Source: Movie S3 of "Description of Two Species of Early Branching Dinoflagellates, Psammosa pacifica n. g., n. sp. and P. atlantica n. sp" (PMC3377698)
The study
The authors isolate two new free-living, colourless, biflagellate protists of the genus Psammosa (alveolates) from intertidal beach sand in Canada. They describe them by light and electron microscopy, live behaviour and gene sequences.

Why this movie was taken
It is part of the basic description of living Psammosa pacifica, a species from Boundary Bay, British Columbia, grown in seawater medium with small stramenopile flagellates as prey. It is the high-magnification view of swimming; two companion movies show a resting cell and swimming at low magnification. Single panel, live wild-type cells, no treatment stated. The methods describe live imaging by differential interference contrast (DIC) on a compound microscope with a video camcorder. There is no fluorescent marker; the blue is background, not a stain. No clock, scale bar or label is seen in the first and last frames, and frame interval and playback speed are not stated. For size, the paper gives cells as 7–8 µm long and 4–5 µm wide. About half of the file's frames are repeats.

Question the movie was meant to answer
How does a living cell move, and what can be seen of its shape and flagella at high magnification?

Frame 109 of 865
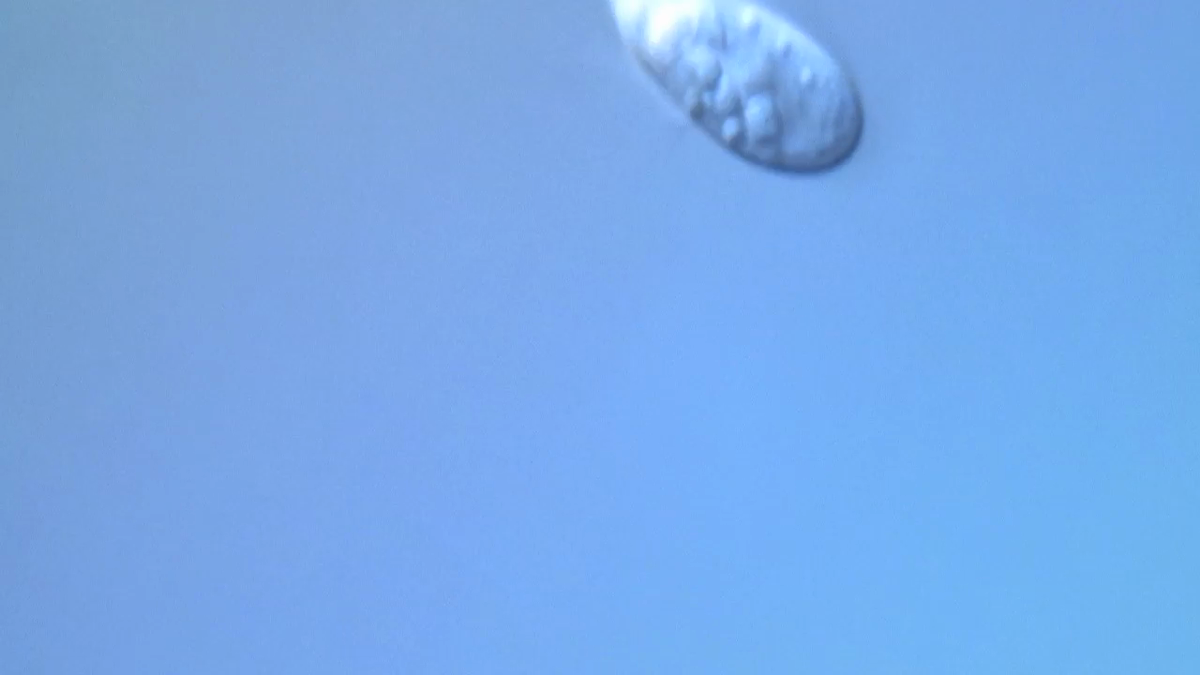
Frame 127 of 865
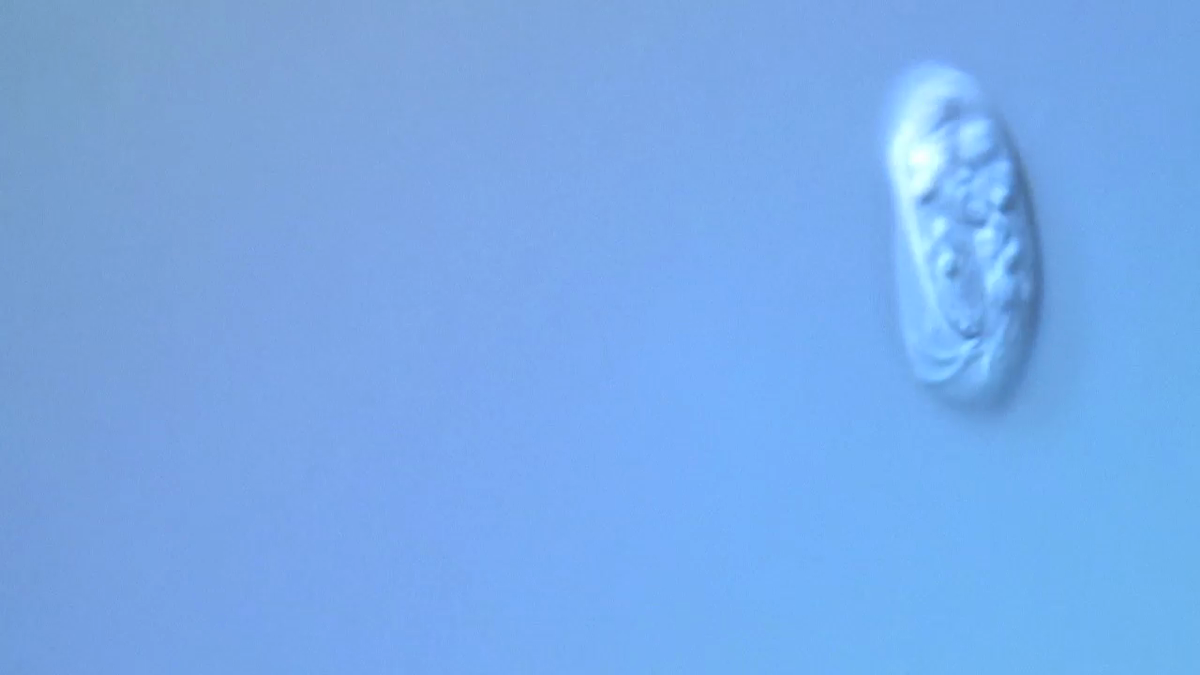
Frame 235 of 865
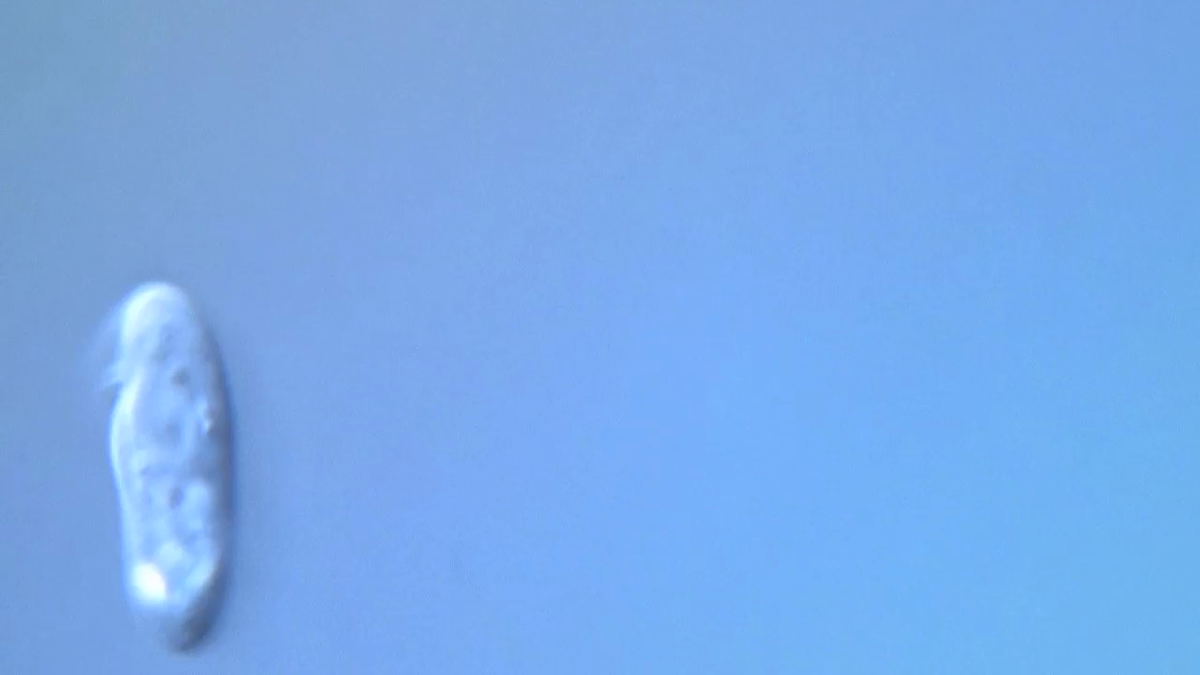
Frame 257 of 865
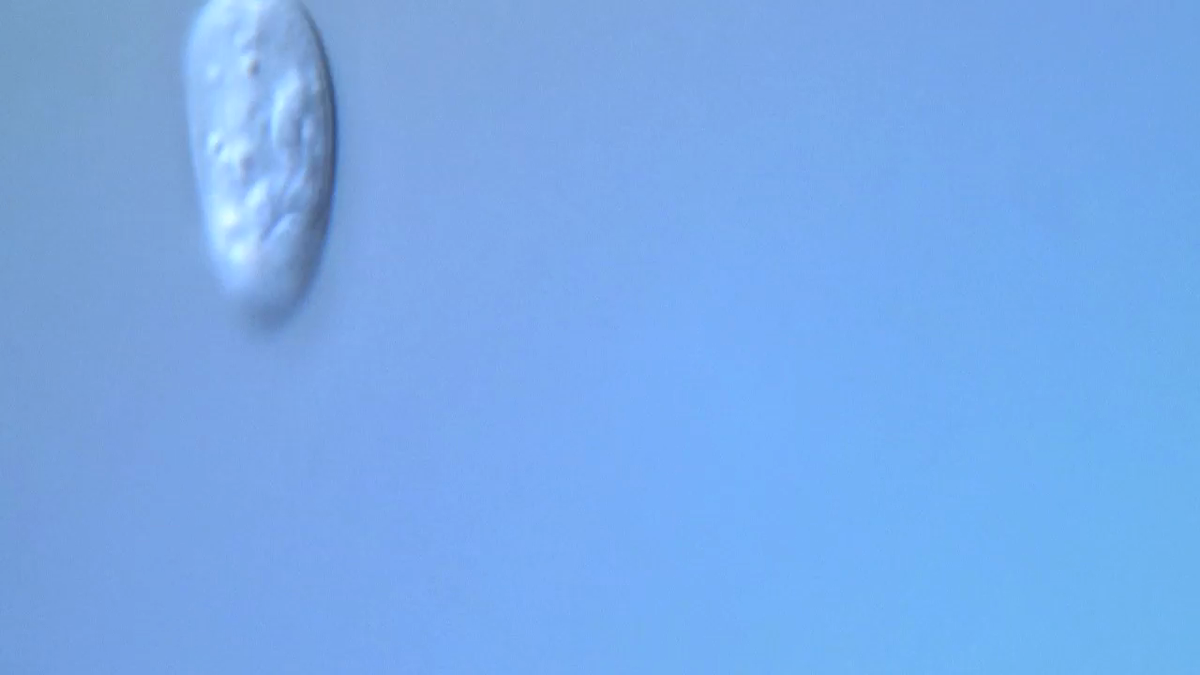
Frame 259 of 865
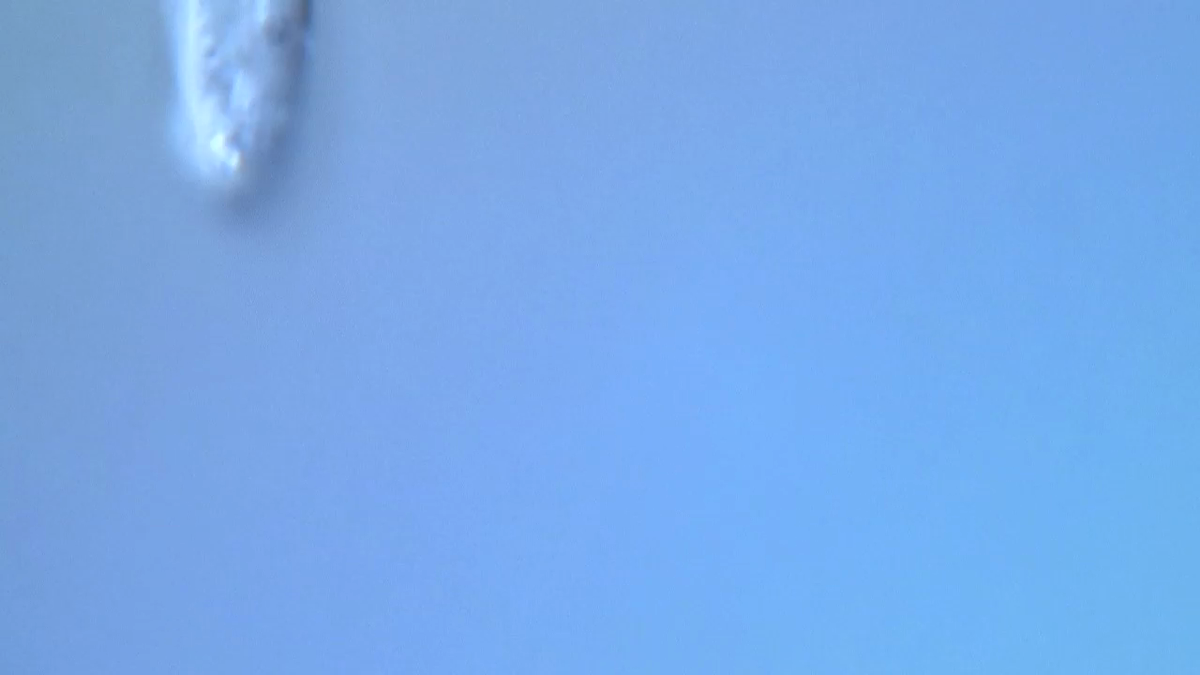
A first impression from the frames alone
Clockwise turning is gated by roll phase, and the cell turns away from its flagellar notch. In several cycles the cell swings clockwise as the notch comes onto its left flank and barely turns, or drifts slightly back, when the notch is on the right. Clockwise is away from a left-sided notch, the direction expected if thrust acts off-axis on the notch side. A fixed body-frame thrust should give an equal opposite swing half a roll later, and it does not. Something breaks the symmetry: perhaps drag near the glass, or a beat that changes within the roll. The background only says that cells swim. The one-sided gating is well supported here for one presumed cell; its mechanism is inference.

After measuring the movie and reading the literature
Rolling flagellate turns right once per roll
In one filmed cell of a tiny marine flagellate, all 11 turning steps that could be measured were clockwise swings of about 80 degrees, and in the six rolls where its groove could be seen on the left, that was when it swung; for the rest of the roll it nearly held its heading.

What could not be tested comes first: the cell's depth, its flagellar beat during a turn, playback speed, other cells and the opposite glass surface. The observation is firm for one presumed cell; its cause is open.

A Psammosa cell carries a ventral groove near its front, where two unlike flagella emerge. As the cell rolls, the groove is seen on the left, facing, on the right, then hidden. The movie is squeezed horizontally by about a quarter, which I corrected, and has a cut or stage jump at frames 397-399, which I left out. Heading then rises as a staircase. Eleven of eleven measured steps are clockwise, mean 78 degrees, though only three have the whole cell in view at both ends. Twelve plateaus average -6 degrees, and four of them do not drift back. With the groove left, in six of six cycles, the cell turns clockwise at 7.9 degrees per frame; with it right, in seven cycles, the mean is -0.4, with 10 of 28 intervals slightly clockwise. Groove side was scored by eye. The contrast survives any pixel aspect, and a rear bright spot gives the same ordering, more weakly.

Two further features appear. The cell moves about 2.5 times faster in the groove-left phase. And the body pivots ahead of its centre: nose away from the groove, the centre toward it.

In the low-magnification movie, four of four tracks in the last two clips loop clockwise; two are continuous with bottom spiralling. Of five swimmers in other clips, three bend anticlockwise, one is straight and one turns clockwise. This leans toward a surface effect but does not prove it, and groove side cannot be seen there. The rival is a pulsed beat: in one resting cell the posterior flagellum recoils every 41-45 file frames, near but outside the 28-40 frame step interval, with unknown playback speeds.

The passages of the paper I read report rotating swimming and non-rotating circling, not roll-locked turning or its handedness; Figures 1 and 2 show morphology only. Polygonal swimming with roll-coordinated turning is known in Euglena, driven by light, and sperm turning sense depends on which face meets the surface. What is left is a new case of a known kind in this species, mechanism untested. A test is many cells filmed in depth at both surfaces with the beat resolved.

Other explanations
1. Beat-timed kick (about 40%): propulsion itself is pulsed once per roll. For: in S1 (one resting cell) the posterior flagellum sweeps slowly and recoils within about 4 frames, three recoils seen about 41-45 file frames apart; speed and turning rise together; a straight trailing flagellum is glimpsed near step end in 3 cycles (about 351, 427, 595-597). Against: 41-45 does not overlap 28-40; playback speeds of S1 and S3 are unknown; PCA of S1 gave inconsistent periods of 44, 55 and 73; beat not resolved in S3. It may act together with a surface, which would explain why turns have one hand.
2. Steady surface circling plus a symmetric wobble (about 10%): predicts rates symmetric about about 2 deg/frame; observed near zero most of the cycle with bursts of about 8-12.
3. Projection, pixel aspect, stage motion or splice (about 4%): contrast holds at every aspect, body orientation is independent of stage translation, the splice is excluded.
4. Constant body-frame thrust in bulk (about 1%): gives one roll per heading circuit, not about 5 (net about 72 degrees per roll).

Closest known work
Nearest: PMC11588070 (opened, passages), Euglena gracilis. Same: turning tied to roll gives polygonal swimming in a plane. Differs: driven by light through a photosensor and beat switching. It cites the original polygonal-motion paper, which I did not open. Left as new: the same kind of path in Psammosa pacifica, one cell, with the groove side of the turn measured and no light stimulus stated.
PMC4354980 (opened, passages), mouse sperm: face toward the surface sets turn sense in >50 cells without exception. Differs: both faces turn, oppositely; here one phase is nearly silent.
PMC9586295 (opened, passages), Heterosigma: more sharp turns near walls with flagellar contact; no roll-phase gating in the passages read.
PMC3989336 (opened, passages): Colponema and Acavomonas swim in spirals or zigzags near the dish bottom; no phase analysis.
Search listings only, not opened: PMC8387022 (bovine sperm rolling), PMC7617974 (Chlamydomonas helical navigation).

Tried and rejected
First ellipse fit gave no output and was replaced by a faster one. First S2 linker lost fast cells and was rebuilt; S2 tracks of drifting objects, labels and debris were ignored. S1 beat period by PCA was inconsistent (44, 55, 73 frames) and was read from a frame sheet instead. S2 turning autocorrelation has peaks at 3, 5 and 8 kept frames for the looping track and none clear for the other loops: no firm roll period. Plateau 699-709 (-100 degrees) was a misfit at frame 709 on an edge-cut cell; replaced by 711-723, +6. A link between turning and measured focus or depth was not attempted.

